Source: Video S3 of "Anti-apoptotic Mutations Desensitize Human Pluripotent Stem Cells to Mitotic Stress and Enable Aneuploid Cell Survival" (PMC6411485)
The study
The authors film dividing human pluripotent stem cells, disturb their mitosis with drugs, and ask how the cells respond and which genes and proteins influence that response.

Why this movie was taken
It is part of the drug tests on undifferentiated cells. H9 human embryonic stem cells expressing histone H2B-mCherry, which labels chromatin, are treated with nocodazole, a drug that prevents formation of the mitotic spindle (the Methods give 50 ng/mL). There is a single panel, shown in grey: brighter means more H2B-mCherry signal, so nuclei and chromosomes are visible but cell outlines are not. The Methods describe inverted fluorescence microscopy with a 40x objective for this line. The file has 138 frames; no clock is printed, and the frame interval and the time of drug addition relative to the first frame are not given. Scale bar 50 µm.

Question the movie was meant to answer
What happens over time to the chromatin and to individual cells when undifferentiated human stem cells are kept in nocodazole?

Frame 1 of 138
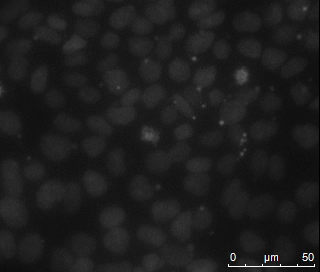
These H9 embryonic stem cells grow as a tightly packed epithelial-like colony, and H2B-mCherry, built into nucleosomes, reports the chromatin of each one. Undifferentiated human stem cells cycle quickly, with a short G1, so in other work a steady few percent are in mitosis at any time. Normally, chromosomes condense, spindle microtubules attach to their kinetochores and align them on a plate, and the spindle checkpoint then releases APC/C to cut cohesin and degrade cyclin B. Nocodazole blocks microtubule polymerization, so kinetochores stay unattached and the checkpoint should hold cells in mitosis. The experiment asks how long they hold, and whether they then die, or slip back to interphase without dividing.

At the start, nearly all cells are in interphase, with smooth, oval, dim nuclei about 10 to 18 µm long. Two cells in the colony, and probably a third at its edge, are mitotic: their H2B is concentrated into compact, ragged masses with projecting chromosome arms and no clear metaphase plate. That fits prometaphase, but one frame cannot tell drug arrest from normal passage. Scattered small bright specks, including a cluster beside one nucleus, are probably condensed chromatin remnants of cells that died earlier, so some background death likely precedes what follows.

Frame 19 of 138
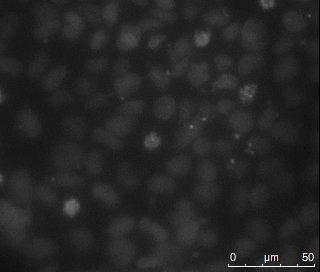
Cells are entering mitosis but none is seen leaving, which is what a spindle-checkpoint block should produce. The two central mitotic cells from the start are still condensed, with no metaphase plate or anaphase, so arrest is now the better reading for them than normal passage. The looser, sometimes ring-like chromosome mass in one of them fits chromosomes that no spindle is aligning.

Two interphase neighbours have joined them, one near the lower left of the colony by frame 4 and one near its upper part by frame 13. In each, chromatin first became coarse within a nearly full-sized nuclear outline, as in prophase, then gathered into a compact clump within about 3–6 frames. The first has held that state since. Condensation therefore proceeds without a spindle, presumably driven by CDK1 and condensin, while unattached kinetochores probably keep APC/C-Cdc20 inhibited. Another condensed cell has appeared at the top edge. No arrested cell has visibly died or decondensed yet.

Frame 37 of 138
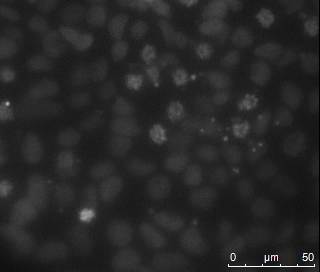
Arrested cells are piling up: interphase cells keep reaching mitosis, but none in view leaves it, so clearly condensed cells rise from about five to at least eleven, plus a few at the edge. Entry is staggered, as expected of an unsynchronized colony in which the drug leaves G2 progression largely intact. In the upper centre, one nucleus is coarse but still nearly full-sized at frame 22 and clumped by frame 25; neighbours follow, one as late as frame 34.

The earlier arrests hold. Their chromosome masses keep changing between clusters, rings and, briefly in one cell, two bars that rejoin, so this was not anaphase. Sister chromatids probably remain joined under the checkpoint while chromosomes shift without spindle forces. The lower-left cell's chromatin becomes smaller, brighter and smoother by frame 37, perhaps from prolonged condensation or early death, though rotation could look similar. Specks beside some mitotic cells were present before or during condensation, so they do not by themselves indicate death from arrest.

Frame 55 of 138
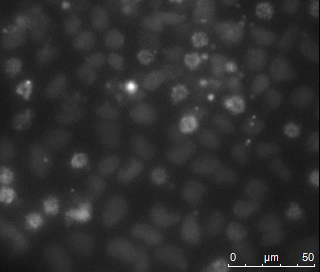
Some arrested cells now appear to die directly from mitosis, without first reforming a nucleus. In the upper centre, a cell that condensed only around frames 32–34 tightens by frame 40, then by frame 43 collapses into a smooth, very bright ball that persists. To its right, a cell mitotic since frame 1 breaks at frame 40 into rounded bodies, which later disperse. This pyknosis and fragmentation fit apoptosis, reached after about 8 frames of arrest in one cell and at least 39 in the other. In other work, human stem-cell mitochondria are primed for death under genotoxic stress (PMC9898288), and Mcl-1 falls during long arrest (PMC4868679); the short hold suggests some cells start near threshold, but H2B alone cannot show either.

Other cells hold on, so death is not synchronous. Entry continues, especially toward the lower left and right, bringing condensed cells to about twenty, with no anaphase. Several older chromosome masses become rounder and ring-like, which does not establish decondensation. The lower-left cell's chromatin stays compact through frame 53, at about 50–55 µm² against 70 earlier and clearly brighter, so it hypercondensed rather than merely rotated; at frames 54–55 it abruptly spreads irregularly, possibly dying or leaving mitosis.

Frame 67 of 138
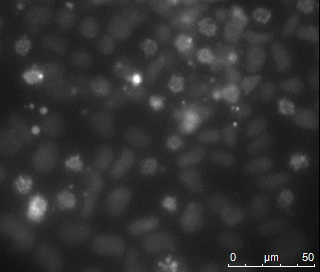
Arrested cells are now dying faster than before, while others hold or enter mitosis; none shows anaphase. At the left of the colony, a dim, rounded nucleus becomes two-lobed, with chromatin lining each lobe by frames 56–58; the chromatin gathers into crescents by 59–60 and separate round bodies by 61. This margination and fragmentation fit apoptosis, but the nucleus was never clearly condensed, so it may have died outside full arrest. A bottom-edge cell also breaks into bright beads.

Two long-arrested cells, in the centre and to its right, lose their rings and become smooth, hazy masses by frames 57–61; the central one had held since frame 1. The lower-left spread chromatin fades by frame 63. Probably dying cells are lifting out of focus, but slippage is not excluded.

Entry continues: left of centre a smooth nucleus coarsens at frame 58 and is clumped by 60, and near the bottom another follows at frames 60–64. In the upper right, beside the older fragments, a coarse nucleus breaks up into lumps at 57–59 and gathers into a round, ragged chromosome mass by 62–64. That is a neighbour condensing, so the earlier fragmentation stands. Two arrested neighbours at lower left merely come together.

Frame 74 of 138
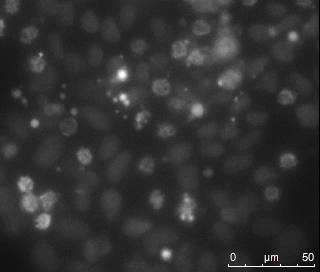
Death directly out of mitosis is now clearer, and it does not need a long arrest. Just below the persistent pyknotic ball, the cell that condensed only at frames 58–60 still has ragged chromatin at frame 66, tightens at 67–68, distorts by 69, and is in separate bright round bodies by 71. It shows no intervening interphase nucleus, which fits apoptosis. Its whole arrest lasted about 8 frames, while neighbours have held for more than 30, and collapse took only a few frames. This suggests a threshold switch, probably caspase activation, that each cell reaches at its own time.

The hazy central mass contracts into a smooth, bright ball by frame 74, favouring pyknosis over the slippage I left open. Two broad hazy masses farther right remain ambiguous.

Below the fragmented cell, a round, coarse body comes into view at frame 73 and is clumped at 74, but its earlier state is hidden; another round nucleus to the left looks prophase-like. Near the bottom, a nucleus does enter mitosis, coarse at frames 68–70 and condensing by 71; its later bright lumps may be drifting debris from the dying neighbour. The lower-left pair separates again as two ragged clumps, not anaphase. Many arrested cells still hold.

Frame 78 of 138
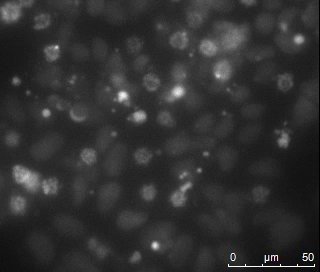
Two more cells with condensed chromatin die, each within a few frames. A right-edge cell keeps ragged chromosomes until frame 75, contracts by frame 76 and breaks into uneven lumps by 78; with no intervening nucleus, this fits apoptosis after arrest and probably reflects executioner caspases acting once a threshold is crossed. Just below the earlier fragmented cell, the lumpy chromatin that came into view at frame 73 tightens into a smooth wedge by 76, then a bright, compact mass. It was condensed for at most a few visible frames, so it either died very early in mitosis or was already dying when it came into focus.

Left of centre, a round, coarse nucleus gathers its chromatin into a crescent along one side by frames 77–78. That resembles apoptotic margination against the nuclear envelope, so my prophase-like reading there was probably wrong, and some cells may die without full arrest.

Near the bottom, bright beads scatter past an arrested cell whose ragged mass survives, supporting debris from a dying neighbour. The lower-left cells rearrange but stay condensed; none shows anaphase or clear slippage.

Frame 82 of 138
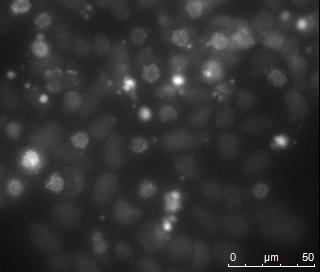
Death is now finishing in cells already committed to it, while most arrested cells hold. The wedge-shaped mass in the centre rounds into a smooth, bright ball by frames 79–80, and the right-edge cell's lumps gather into one bright body with small fragments beside it. Both fit late pyknosis, in which fragmented chromatin compacts.

Left of centre, the crescent becomes an even disc at frames 79–80, a crescent on another side at 81, and a disc again at 82. Most simply, a dying, loosely attached cell carries a cap of marginated chromatin and turns, showing it edge-on or face-on, so the switching is not reversal or recovery.

In the upper right, one smooth mass again shows lumpy chromosomes by frames 81–82, favouring blur over slippage for that cell. The lower-left pair overlaps into one bright mass, probably stacked cells, though early collapse is possible. An upper-left arrested cell that has long carried an attached bead becomes smoother by 82; the bead itself is debris rather than a new bud, but the loss of ragged arms could be an early step in death, mitotic exit or a focus change. No anaphase appears.

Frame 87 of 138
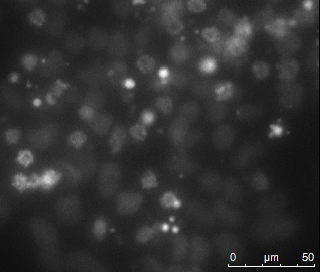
Most arrested cells are still holding, while already dying cells keep remodelling their chromatin. At lower left, the bright mass separates by frame 83 into two ragged, ring-like chromosome clusters. They were overlapping cells, as suspected, not one collapsing or dividing cell; one then shifts beside two arrested neighbours, and all keep mitotic texture, so unattached kinetochores probably still keep the checkpoint active in each.

In the upper centre, the fragmented cell's bodies rearrange through frame 85 and form one bright ball by frame 86, probably pyknotic compaction or clustering. The right-edge remains look rounder around frame 84, then lumpy again by frame 87.

At the upper left, the cell that lost its ragged arms is a smooth, bright oval through frame 86, then abruptly dimmer and broader at 87. Slippage would look like this, but so would lifting out of focus.

A smooth, bright ball appears right of centre by frame 87. It may be the hazy mass contracting or returning to focus, but its path is uncertain. Below it, scattered lumps become a brighter cluster: late condensation or apoptotic fragmentation. Left of centre, an elongated nucleus turns coarse, possibly prophase. No anaphase appears.

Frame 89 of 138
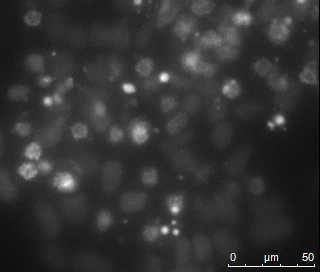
The population keeps moving into arrest. Left of centre, the coarse, elongated nucleus I called possible prophase draws most of its chromatin into a clump with a short tail by frame 88, then into one compact, grainy mass by frame 89. This supports mitotic entry, so some cells probably still reach CDK1 activation and condense their chromosomes this late in the treatment. Just above it, the disc that had carried the chromatin crescent shrinks into a smooth, bright ball, completing its pyknosis.

At lower left, the chain of mitotic cells separates without any sister-chromatid split; two keep ragged chromosome clusters, while the brightest may be overlapping a neighbour or starting to compact. In the centre, an already pyknotic ball slides over an arrested cell, so the two merge only in view.

At the upper left, the smooth former arrest stays dim and broadens further by frame 89, so exit from mitosis remains possible there; focus change is not excluded.

Right of centre, the smooth ball turns hazy again, weakening my contraction reading in favour of a focus change. Below it, the lumps gather into one round, textured mass, more like an arrested cell than fragmentation. The dead right-edge cell shows a round body with smaller fragments, as apoptotic remains would.

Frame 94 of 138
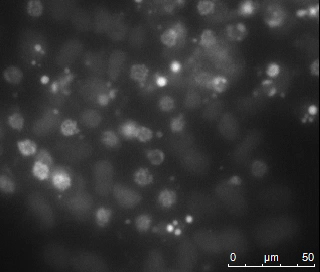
Death is spreading among the condensed cells while others hold or still enter mitosis. At the right of the colony, a cell that had kept ragged chromosomes for at least twenty frames contracts into a bright, compact body by frame 94, fitting pyknosis straight from arrest. Its neighbour dies beside it but differs: it was a smooth, dim disc rather than a clear mitotic figure, and by frame 92 its chromatin lies in crescents at the rim, then in uneven lumps. That margination fits apoptosis, perhaps of a cell that was not in full arrest. An upper-right cell's chromatin becomes a ring of bright lumps, possibly early fragmentation, and below it the recently condensed, textured cell starts to contract.

Entry continues: right of centre, a nucleus that is coarse and elongated at frame 89 is a ragged clump by frames 93–94. The late-entry cell left of centre keeps its compact, grainy chromatin, so its arrest looks genuine.

At lower left, the brightest mass resolves into two condensed cells before they overlap again, arguing against compaction. Near the bottom, a bright bead moves off an arrested cell, leaving its chromosomes ragged and intact. No anaphase appears.

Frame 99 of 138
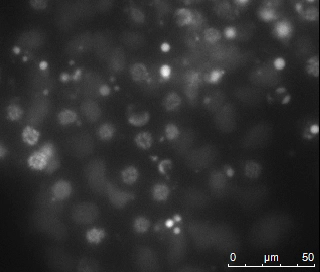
Death continues among the rounded cells. At the centre, a hollow, smooth-rimmed body that came into view only around frame 92 puts out a small bud at frame 96, leaves a fragment beside it at 97, and breaks into bright arcs by 98–99. This fits apoptosis, but its earlier state was hidden, and the smooth rim resembles chromatin marginated along a nuclear envelope, so death from arrest is not shown here. Just above, the hazy mass that resolves into a smooth cap by 98–99 is the cell that collapsed around frame 76, so this is remodelling of dead chromatin.

Right of the centre, a cell that condensed around frames 82–86 becomes a bright, lobed body by 95–96, again death soon after mitotic entry. The upper-right ring of lumps gathers into one smooth ball by 98–99. Several neighbours keep ragged chromosomes, so each cell still reaches its death threshold at its own time.

The recent entry right of centre stays a compact, grainy clump. At lower left, one ring-like mass becomes smooth, larger and about half as bright between 98 and 99; early slippage and defocus both fit. No anaphase appears.

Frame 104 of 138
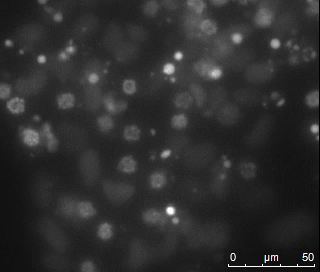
Another arrested cell executes apoptosis while many neighbours still hold. Near the right edge, a lumpy chromosome mass becomes brighter and more irregular by frames 100–101, then breaks into scattered small bodies by 102–104, with no intervening nucleus. The central body whose rim had broken into arcs finishes differently, contracting by 101 into one small, bright mass with fragments beside it. Both fit caspase-driven chromatin breakdown. The cap-shaped remains above it alternate between crescent, haze and uneven lumps, as a turning or remodelling dead cell would.

Mitotic entry continues this late: at lower left, a nucleus that is smooth at frame 99 becomes patchy at 100, draws together at 101–102 and is a ragged clump by 103–104. Beside it, the cell that lost its ring does the opposite. It stays smooth and dim, turns oval by 102 and gives way to a hazy, nucleus-sized body by 103–104. That order fits mitotic slippage, decondensation without division, but defocus and overlap keep it unproven.

The overlapping pair nearby separates again. One cell keeps ragged, clustered chromosomes; its partner's chromatin draws out into a dim, lumpy column by 103–104, perhaps early death or a second cell behind it. No anaphase appears.

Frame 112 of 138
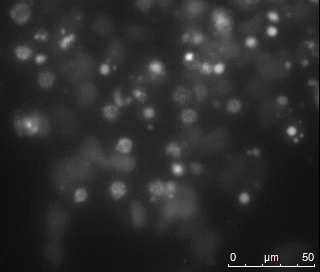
Apoptosis reaches two more arrested cells, and both take the same short route. In the centre, a ring-like chromosome cluster, condensed since about frame 41 and still ragged at 105, puts out a bud by 107, tightens by 108, becomes bright and lobed at 109 and ends as a smooth ball. At lower right, a grainy mitotic mass shrinks by 106 and then stays compact. Neither reforms a nucleus, so death again follows arrest directly, probably once caspases pass threshold. A row of rounded lumps left of centre fits fragmentation too, and probably continues the breakup of the cap-shaped dead remains.

Several arrested neighbours below keep ragged chromosomes while shifting inward. Interphase nuclei there bend and crowd together, suggesting that the remaining sheet is retracting as rounded cells lose adhesion.

At lower left, the column looks like a clump again at 105, so overlap explained its shape, but probably the same cell becomes a hazy mass with bright bodies by 109–112, which fits fragmentation. The newly condensed cell there holds. A round, grainy nucleus at the upper left could be prophase or slippage, but its history is unclear. No anaphase appears.

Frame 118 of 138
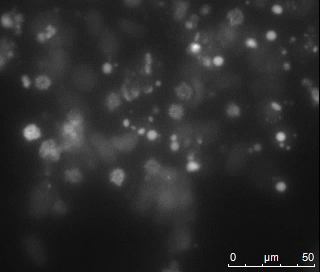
Two more arrested cells go straight into apoptosis in the lower centre, each in about four frames after a long hold. In the left one, ragged chromatin buds at frame 113, breaks into lumps at 114, tightens into bright bodies by 115–116 and is a string of small beads by 118. In the other, the chromosome mass becomes a ring of separate lumps at 113–114, which scatter around the older pyknotic ball by 116. Neither reforms a nucleus, so the abrupt, probably caspase-driven switch still fits.

Close neighbours keep ragged chromosomes throughout, so death remains cell-autonomous in timing. The bright mass above the centre becomes a beaded column by 118, more likely dying chromatin than a metaphase plate.

At the left, condensed cells drift in from outside the field, so they are not new mitotic entries. Interphase nuclei below crowd further inward, supporting sheet retraction. The round, grainy upper-left nucleus lies among lumps by 118, perhaps fragmenting, though overlap is possible. No anaphase or clear slippage appears.

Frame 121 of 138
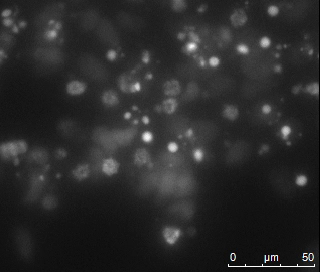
Cells that had already begun dying are finishing their chromatin breakdown, while their arrested neighbours still hold. Above the centre, the beaded column shortens by frames 120–121 into two bright lumps with small bodies around them, which supports dying chromatin over a metaphase plate. In the lower centre, two adjacent bodies give way to one smooth, bright ball by 121, and the uneven mass beside them becomes more compact. At the upper left, lumpy chromatin now forms separate round bodies. All this fits late apoptosis, when chromatin fragments and the pieces compact or cluster.

Ring-like and ragged chromosome masses persist in the centre and below, so the checkpoint probably still holds those cells. The condensed cells at the left are displaced toward and partly past the field edge, as expected of rounded, weakly attached cells. A broad, grainy disc among them at 119 is untraceable afterwards, so it cannot establish slippage. The ragged mitotic cell at the bottom probably moved in from the edge already condensed, rather than newly entering mitosis. No anaphase appears.

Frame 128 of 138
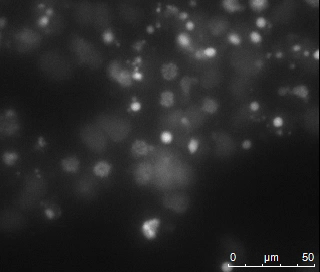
At least one long-arrested cell now probably slips out of mitosis instead of dying. Left of centre, an isolated cell condensed since about frame 38 is a tight, oval mass at 121 and a smooth disc at 122–123. At 124 its chromatin spreads into an elongated, sharp-edged body about twice as large, and by 125–126 it is a smooth oval some 20 by 12 µm, as dim as the interphase nucleus beside it. Its total H2B signal is roughly kept, and one body forms without any split. A broader, dim nucleus lies there at 127–128. This fits decondensation without division, as when cyclin B slowly falls below threshold despite the checkpoint (PMC4868679); focus change alone would not give the sharp, elongated stage.

Most remaining mitotic cells hold: in the centre and below it, at least five chromosome masses stay ragged or ring-like. Death continues elsewhere. At lower left, a small round cell's chromatin collects along one side of a dim disc by 125 and shrinks to a bright lump by 128. At the left edge, two chromatin bars in one round body at 125–126 do not separate but collapse into lumps, so this is apoptosis, not anaphase. The bottom cell buds at 122–123, and its brighter, lobed form at 128 may be early collapse or rotation. A pyknotic ball at lower right shifts about 30 µm between frames, so dead cells are detaching.

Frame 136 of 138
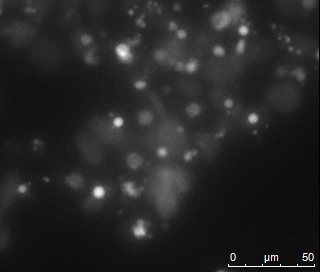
Arrested cells are still crossing the death threshold one at a time, some after very long holds. The upper of the two ring-like cells in the centre, condensed since about frame 66, stays ragged through frame 131, becomes uneven with a protrusion at 132, draws into lobes at 133 and is a small, bright body by 134. At lower left, a ring-like cell becomes a smooth, bright ball by 135, after apparently jerking toward the bottom as a lumpy mass at 133, perhaps during blebbing. Below the centre, another chromosome mass collapses into lumps by 133–136. None reforms a nucleus, again fitting caspase-driven death from mitosis.

The bottom cell keeps bright, uneven lobes and gains small satellite bodies, so early collapse now looks likelier than the rotation I also allowed.

At least three nearby cells retain condensed chromosomes without anaphase. Where the isolated cell left of centre decondensed, a single large, dim nucleus persists without fragmenting, which supports slippage there, although focus is poor. Near the centre, one interphase nucleus stretches into a thin, dim strip, probably pulled as the remaining sheet retracts.

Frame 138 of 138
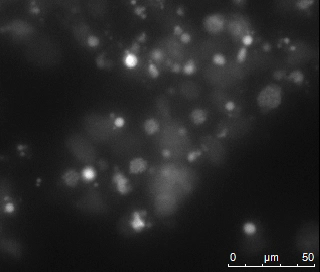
At the end of the movie, the colony is still split between arrest and death. At least four cells in the centre and lower left keep ragged, condensed chromosomes without anaphase, so the checkpoint probably still holds them. The lower-left cell stays a smooth, bright ball, and the lobed chromatin in the two cells below the centre changes shape without recovering a nucleus, supporting apoptosis. A pyknotic ball at the colony's right edge is gone by frame 137, while another appears in the cell-free area; detachment is likely, but they cannot be matched.

At the right, a large, dim nucleus looks smaller and grainy at frame 138. This could be prophase, but focus change may contribute and the movie ends before it clumps.

Overall, many undifferentiated cells entered mitosis asynchronously, held for anything from about 8 frames to well over 60, and often died directly from arrest. No division was seen. One cell probably slipped into a single interphase-like nucleus, and a few others lost their condensed form ambiguously, so exit without division seems uncommon here but not absent. H2B shows the chromatin collapse; caspase activation remains an inference.

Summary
Spindle microtubules normally attach to kinetochores and silence the checkpoint, releasing APC/C to trigger anaphase. Nocodazole removes the microtubules, so H9 cells still condense their chromosomes but cannot align or separate them. At frame 1 the colony was a packed sheet of interphase nuclei with two or three mitotic cells. Cells then entered mitosis asynchronously, with about eleven clearly condensed by frame 37 and about twenty by frame 55; entry still occurred around frames 87–104. Their chromosomes stayed in ragged clusters or rings, as expected if unattached kinetochores keep the checkpoint active.

From about frame 40, arrested cells began to die, and deaths continued to the end. Ragged chromatin typically budded or tightened, then became smooth balls or separate bodies within about two to five frames. This fits apoptosis, though caspase activity was not measured. Arrest before death ranged from about 8 frames in two cells to about 65 in others. One cell held for some 80 frames, then probably slipped into a single interphase-like nucleus (frames 120–128). By frames 118–138 the sheet had thinned and retracted, pyknotic remains were widespread, and at least four cells were still condensed. The frame interval is unknown, so durations in hours cannot be given.

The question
Undifferentiated cells kept in nocodazole condense their chromatin, hold in a prometaphase-like state for variable times, and often die directly from mitosis without reforming a nucleus. The movie answers this clearly for individual cells: ragged chromosomes collapse or fragment at frames 40–43, 67–71, 75–78, 105–112, 113–118 and 131–136. I saw no anaphase, whereas cells in the paper's movies of mitosis without the drug form a plate and separate their sisters. One probable slippage and a few ambiguous losses of condensation (frames 54–63, 82–89, 98–104) show that death is not the only exit. The movie answers only partly for the population: cells overlap, defocus, drift and detach, so fates cannot be counted. Without an untreated panel, it cannot show how much death the drug caused.

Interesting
1. Neighbours in the same drug die after very different arrests, yet each collapse is abrupt. This could reflect cell-specific apoptotic thresholds, such as differing Mcl-1 levels; in tumour lines, a rising death signal is thought to race against slow cyclin B loss (PMC4868679). I am confident of the pattern, not the cause. Test: track single cells with Mcl-1, cyclin B and caspase reporters, with Mcl-1 stabilized or caspases inhibited.

2. Some dying cells were never seen fully condensed: smooth, rounded nuclei gathered chromatin at their rim as crescents or arcs before collapsing (frames 53–61, 72–82, 83–94, 92–101, 121–131). They may be interphase cells killed by microtubule loss, cells that had slipped earlier, or cells damaged beforehand. Confidence is low to moderate, because several came into focus only shortly before dying. Test: add a cell-cycle reporter and a nuclear-envelope marker, and treat cells held in G2 by CDK1 inhibition.

3. The remaining sheet bends and retracts (frames 105–136) as the cell-free area grows. Lost anchorage around rounded cells could cause this, as could contractility: in other cells, microtubule depolymerization releases GEF-H1, which activates RhoA (PMC7399486). The whole field also shifts by about 30 µm, so stage or colony movement may contribute. Retraction is likely, its cause uncertain. Test: image membranes and adhesions with ROCK inhibition, comparing nocodazole with an Eg5 inhibitor, which arrests mitosis but spares microtubules.

